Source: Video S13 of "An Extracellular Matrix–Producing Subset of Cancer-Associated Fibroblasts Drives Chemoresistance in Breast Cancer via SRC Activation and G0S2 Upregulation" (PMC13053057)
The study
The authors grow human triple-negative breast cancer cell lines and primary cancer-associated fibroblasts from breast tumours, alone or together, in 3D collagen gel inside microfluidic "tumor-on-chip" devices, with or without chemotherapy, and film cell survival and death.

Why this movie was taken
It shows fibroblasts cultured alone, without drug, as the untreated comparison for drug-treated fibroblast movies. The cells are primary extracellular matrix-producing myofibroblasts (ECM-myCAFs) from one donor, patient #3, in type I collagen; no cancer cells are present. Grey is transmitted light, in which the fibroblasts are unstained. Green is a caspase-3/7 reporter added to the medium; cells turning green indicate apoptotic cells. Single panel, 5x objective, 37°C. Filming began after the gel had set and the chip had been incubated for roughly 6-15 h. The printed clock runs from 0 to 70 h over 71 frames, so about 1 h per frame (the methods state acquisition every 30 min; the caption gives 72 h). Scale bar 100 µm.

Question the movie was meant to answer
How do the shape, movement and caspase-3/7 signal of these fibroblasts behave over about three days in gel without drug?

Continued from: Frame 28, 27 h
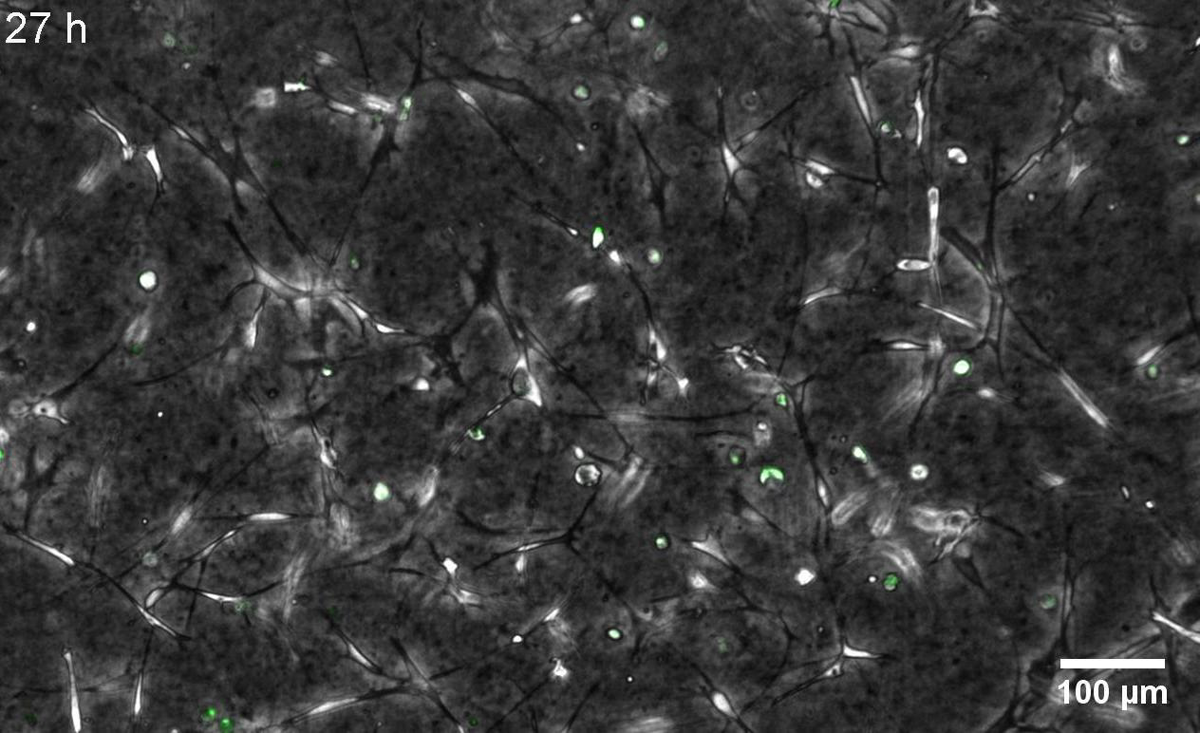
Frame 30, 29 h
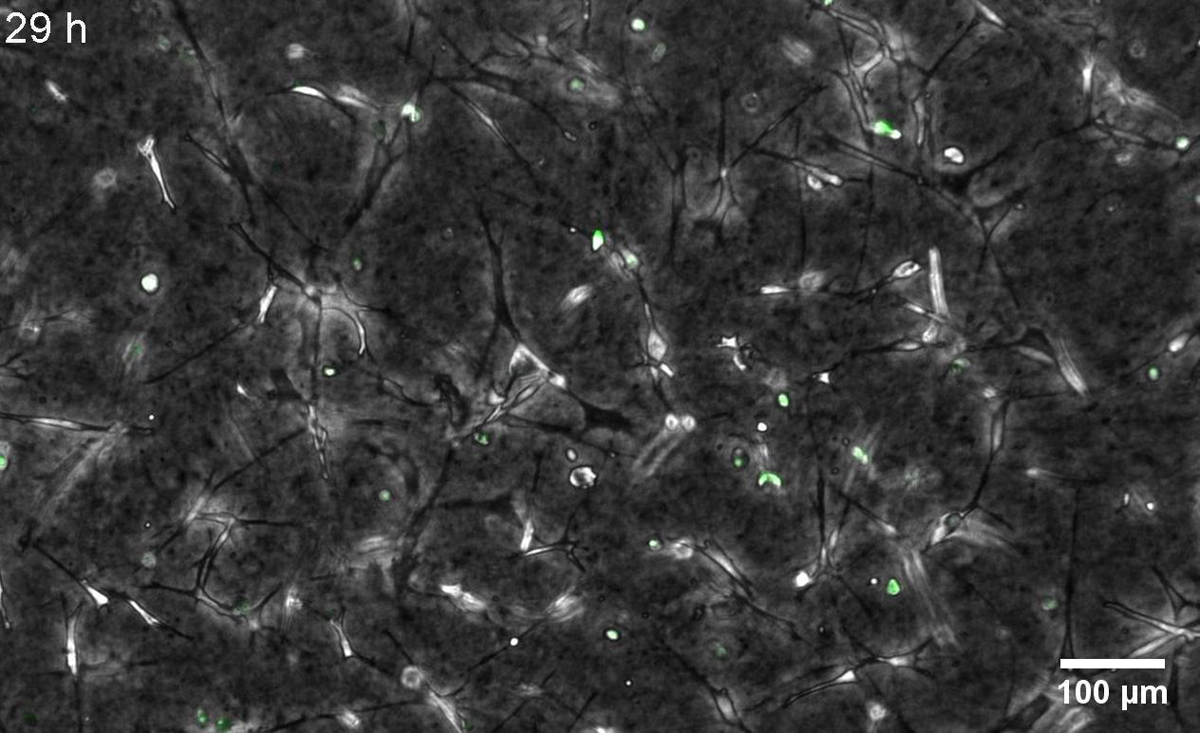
Two dying fibroblasts probably reach late, lytic apoptosis between 27 and 28 h: bright, round caspase-3/7-positive bodies, one left of centre and one on the right, abruptly shrink or become faint speckled haze. Membrane rupture releasing contents and cleaved reporter would explain a loss this fast, though movement out of focus could contribute. Elsewhere, caspase activation continues: a small positive body among the upper-right spindle cells becomes larger and much brighter by 29 h, and the lower-right dying cell shrinks from a speckled sphere to an angular, condensed body.

Live cells keep reshaping. In the close-up, a broad, branched fibroblast appears at 28 h and by 29 h gives way to a long diagonal process, while the cell with the visible central oval puts out several arms. Its oval narrows at 28 h and is hard to see at 29 h, as a nucleus would be when the cell around it stretches, so nothing here shows uptake of a dead body.

At 29 h, two touching round, reporter-negative bodies appear near the centre. They could be daughters of a fibroblast division, but no mitotic figure was seen, so early rounding before death is possible.

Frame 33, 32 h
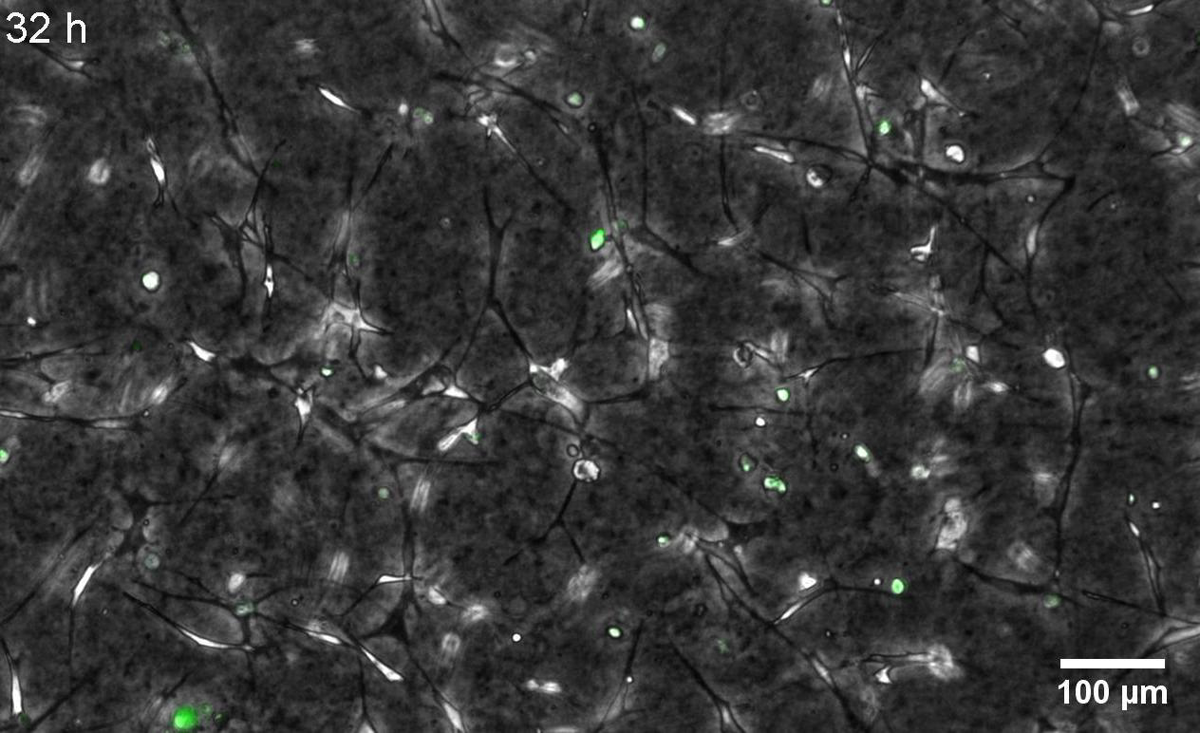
Apoptotic fibroblasts continue to break down while live neighbours rebuild the network. Among the upper-right spindle cells, the bright caspase-3/7-positive body becomes diffuse at 30 h and a small compact remnant by 32 h. This haze-then-shrink sequence fits membrane failure releasing cleaved reporter. The crescent remnant below centre becomes a lumpy, fragmented body by 31 h. At the lower left, a compact body with little or no signal lies at the edge of the field at 30 h, is oval with a faintly positive rim at 31 h, and by 32 h a large, strongly positive sphere is there, probably the same cell rounding and swelling as caspases act within about an hour.

The touching round bodies are gone by 30 h without gaining signal, which weakens early death and makes division with respreading more likely, though the daughters were not traced.

In the close-up, the star-shaped cell thins and is lost from view, and by 32 h a broad fibroblast lies against a faint remnant. Several processes converge on another faint positive remnant, which persists, so uptake remains unproven. By 31–32 h, fibroblasts near the burst body form a taut cord spanning over 300 µm, probably several cells pulling end to end.

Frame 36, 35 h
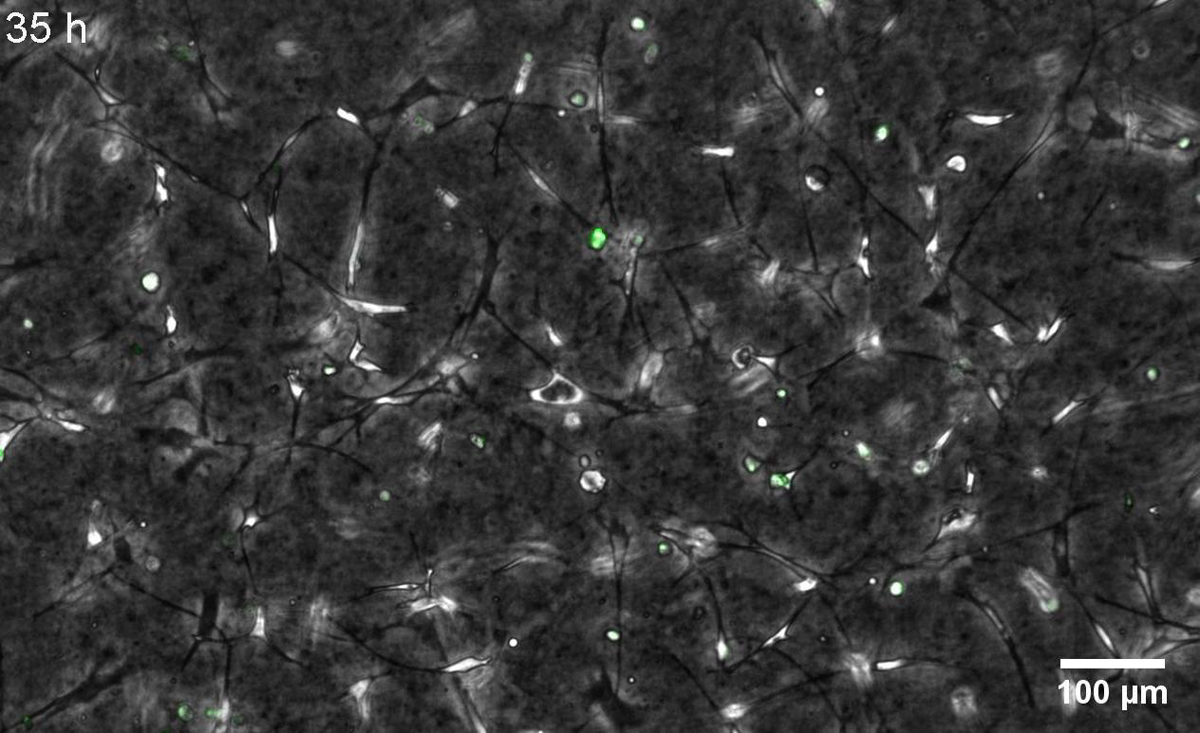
The fibroblast network keeps rearranging under tension. In the close-up, the upper taut cord bends by 33 h into a Y, its vertex about 50 µm lower at a bright angular cell that was already there. This cell probably supplied a new contact that redirected the pull. By 35 h thinner, straight diagonal processes have replaced the broad arms. Below, a three-armed cell broadens at 33–34 h and then thins, and another broad body appears and goes within about an hour, by shape change or by crossing the focal plane.

Caspase-3/7-positive remnants keep breaking down: one right of centre shrinks sharply between 32 and 33 h, and the large sphere at lower left collapses by 33 h to small positive bodies covering about a fifth of its former signal area, as rupture would leave. The strongest body above centre, signal-bearing mainly at one end until 31 h, fills with signal by 33 h and is lumpy by 34–35 h without moving, consistent with continuing reporter cleavage and late fragmentation. A fibroblast curves beside the faint speckled remnant at 34 h and moves off, leaving it behind, which argues against uptake there. New activation is weak and sparse.

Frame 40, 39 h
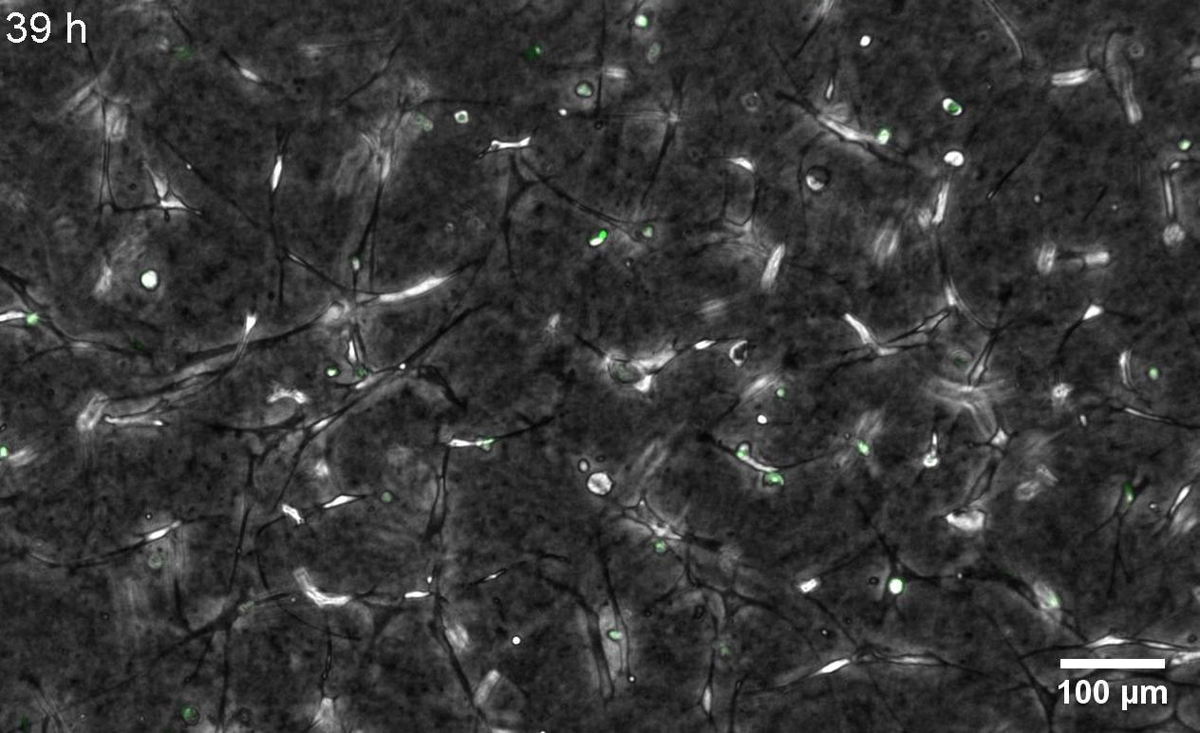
Without drug, the fibroblasts keep joining and releasing tension-bearing links. In the close-up, a straight process nearly 200 µm long stands out at 37 h and is largely gone by 38 h. Meanwhile, elongated cells along the top line up into a diagonal cord that spans over 300 µm by 39 h, probably by pulling end to end through shared anchorages.

A small spindle cell reaches the old round caspase-3/7-positive body by 36 h, presses against it at 37 h and is on its far side by 38 h. The body remains round and in place, so this contact does not lead to uptake. Elsewhere, a fibroblast drapes across two remnants by 39 h, with uptake unresolved.

New death is sparse: at the upper right, a rounded, reporter-negative body at 37 h gains signal at 38 h and brightens by 39 h, so rounding precedes detectable caspase activity. On the right, two touching round bodies appear only at 38 h, over an older faint remnant. This is another possible division, though no mitotic figure is seen.

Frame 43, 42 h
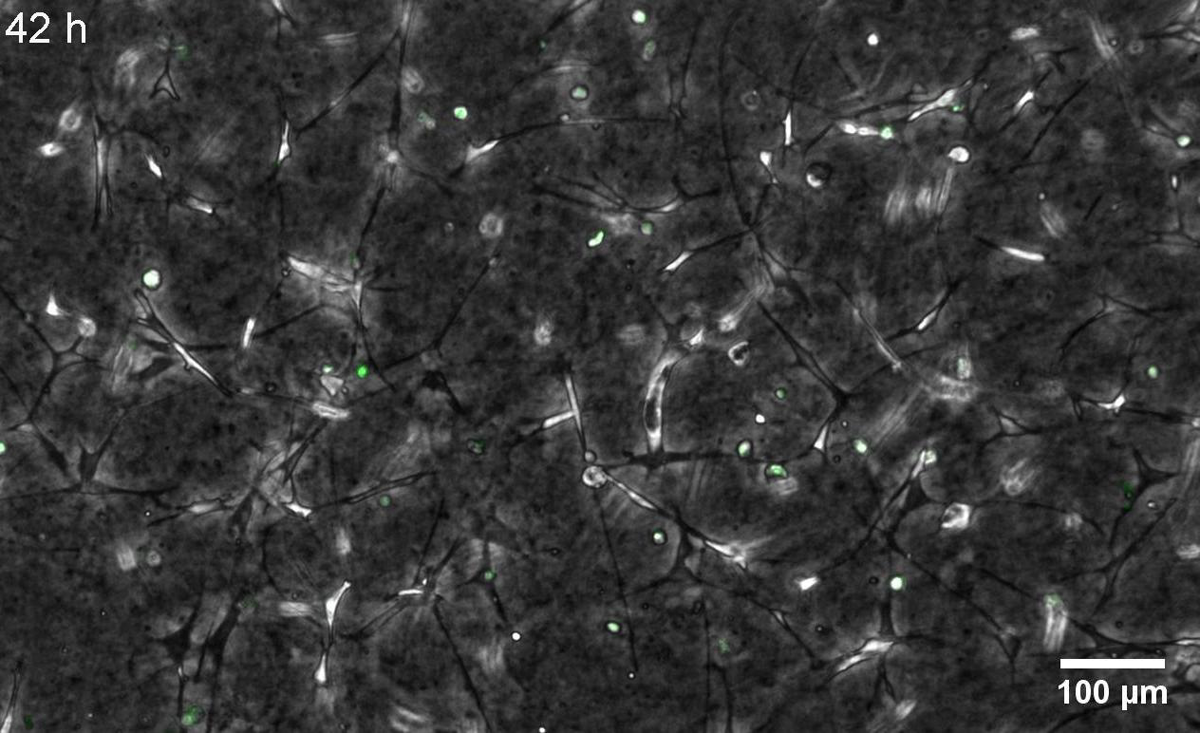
The fibroblasts release one tension-bearing link and build others within hours. In the close-up, the lower part of the 300 µm cord gives way by 40 h to a compact, multi-armed cell still tethered by a thin process. By 41–42 h a slender spindle lies there, roughly perpendicular to the old line. Probably that cell lost adhesions at one end, recoiled and repolarized along new anchorages, though it was not traced continuously. Near the centre, straight processes converge by 41 h on a round body with no detectable signal now. This body carried caspase-3/7 signal at 0 h, lost it by 5 h and has kept its place, so it is probably a dead cell serving as a passive handhold.

Death continues at a low rate. Beside a small old remnant, faint caspase-3/7 signal at 39 h becomes strong by 40 h, then condenses into a small, bright round body. At the upper right, the recently activated body swells about fourfold in signal area and brightens at 40 h and is only a faint remnant by 41 h, so signal onset to probable lysis takes about three hours. A positive body at the left edge similarly becomes diffuse before disappearing by 42 h.

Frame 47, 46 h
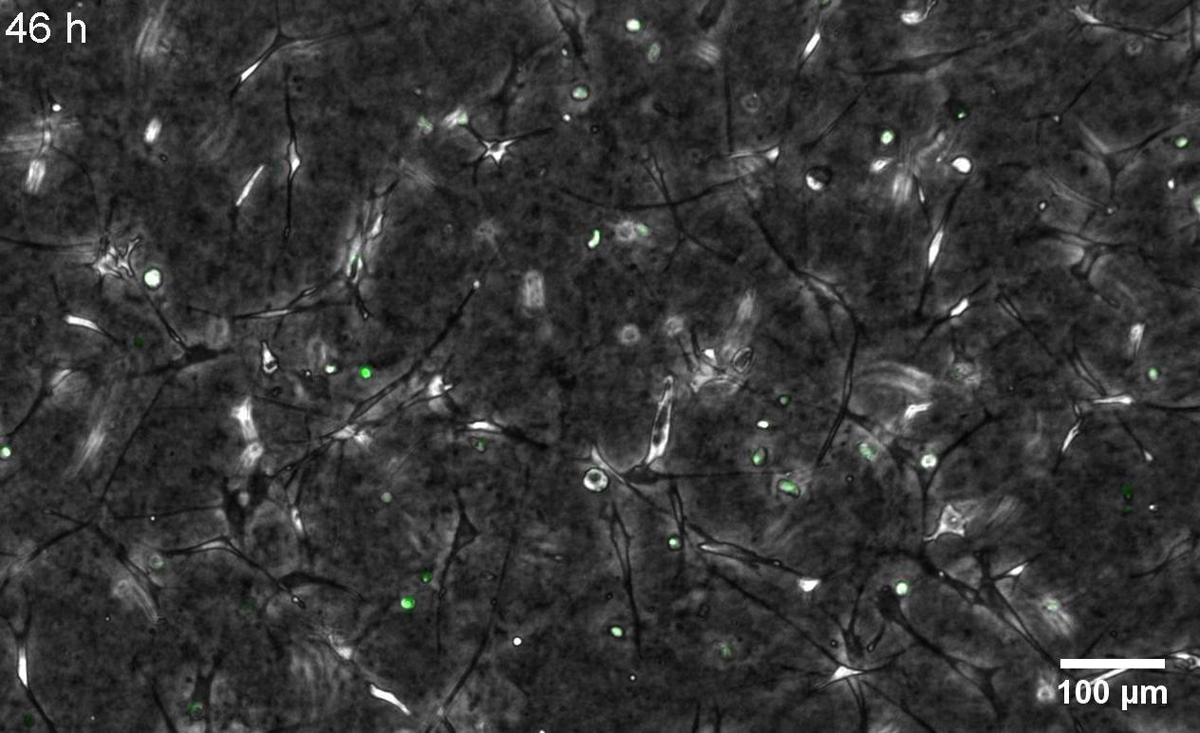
The fibroblasts keep crawling and regrouping without drug, and a small number still die. In the close-up, a spindle cell probably pulls its body forward at about 20 µm per hour along a process anchored in the gel. By 45 h it reaches the large round caspase-3/7-positive body, where by 46 h a cell with short, branching arms lies, probably feeling out new anchorages. The dead body does not move. A broad, dark fibroblast below also shifts about 50 µm and meets a thin diagonal process.

Near the centre, the straight link to the old round body, whose signal has faded, lets go by 44 h without displacing it, as expected if that body is a passive handhold.

At the lower left, a bright, elongated body is only faintly signalling along one edge at 45 h; at 46 h a strongly positive sphere lies in its place, with a smaller positive body nearby. If they are the same cell, rounding and most of its caspase signal fall within one hour. Right of centre, an old compact positive body looks speckled at 46 h but keeps its signal, so this is probably a focus or overlap effect rather than lysis.

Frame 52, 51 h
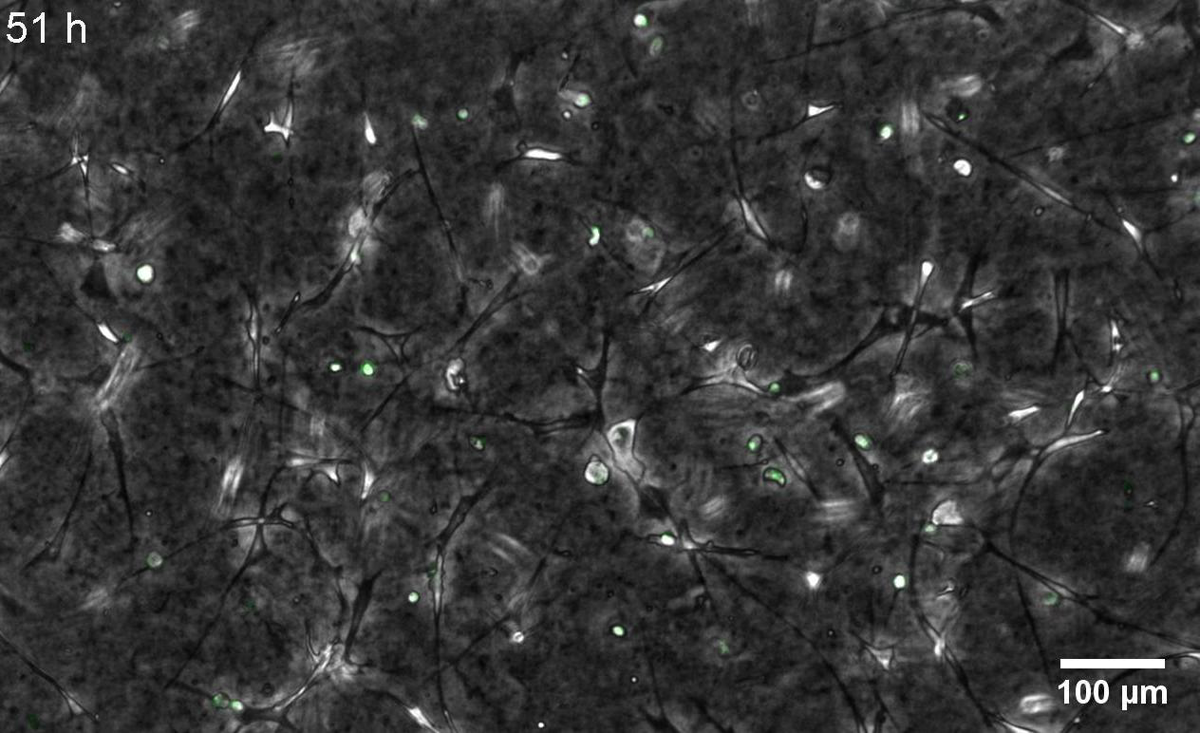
The fibroblasts keep moving without drug, and one compact cell shows that rounding is not always a step toward death. In the close-up, this teardrop-shaped, reporter-negative cell puts out short processes by 48 h, becomes a spindle by 49 h and a long, thin cell by 51 h, gaining no detectable caspase-3/7 signal. It probably rebuilt its collagen adhesions and stretched along them. To its left, a broad, dark fibroblast shifts about 50 µm between 46 and 47 h, then slows and stretches thin by 50 h.

Near the centre, an elongated cell with a visible central oval, probably its nucleus, swings toward the stationary round body and by 51 h broadens against it. The round body, positive at 0 h and faded since, turns granular and regains weak signal from about 47–48 h, as if leftover or newly reached reporter were lighting up in a dead cell.

New caspase activation is sparse, mainly small bodies right of centre and at the lower left. One patch overlies a triangular spread cell at 48 h, but by 51 h it marks only a small body at that cell's corner, so a dying neighbour is likelier than recovery. The strong lower-left body dims and shrinks within an hour after 46 h, probably losing reporter as its membrane fails.

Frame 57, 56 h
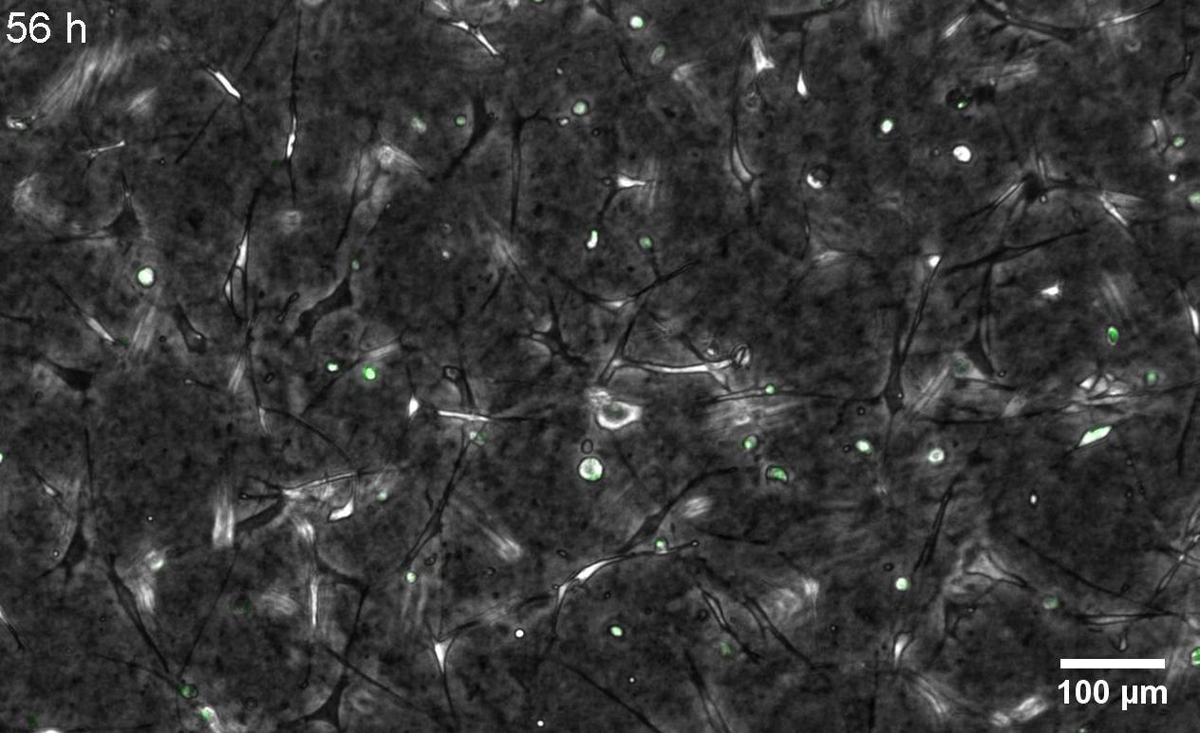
The live fibroblasts keep crawling without drug, and their grip on dead bodies is again temporary. In the close-up, the broad cell against the granular round body lets go of its lower contacts and jumps about 40 µm between 53 and 54 h, then rounds into a compact, ring-like shape around its dark central oval, as expected when contractile tension meets failing adhesions. The round body stays put while its speckled caspase-3/7 signal roughly doubles between 51 and 56 h. Because it was already positive at 0 h, this is a late change in an old dead cell rather than a new death. Farther left, a dark fibroblast slides away from a small positive body, leaving it behind.

On the right, two cells newly activate caspase. A bright, elongated cell appears to become a small, positive oval by 53 h. Another is long and negative at 53 h, then shorter and positive by 54 h, and is still angular at 56 h. Here detectable caspase activity precedes rounding, so the order varies between cells. Most spindle cells remain negative.

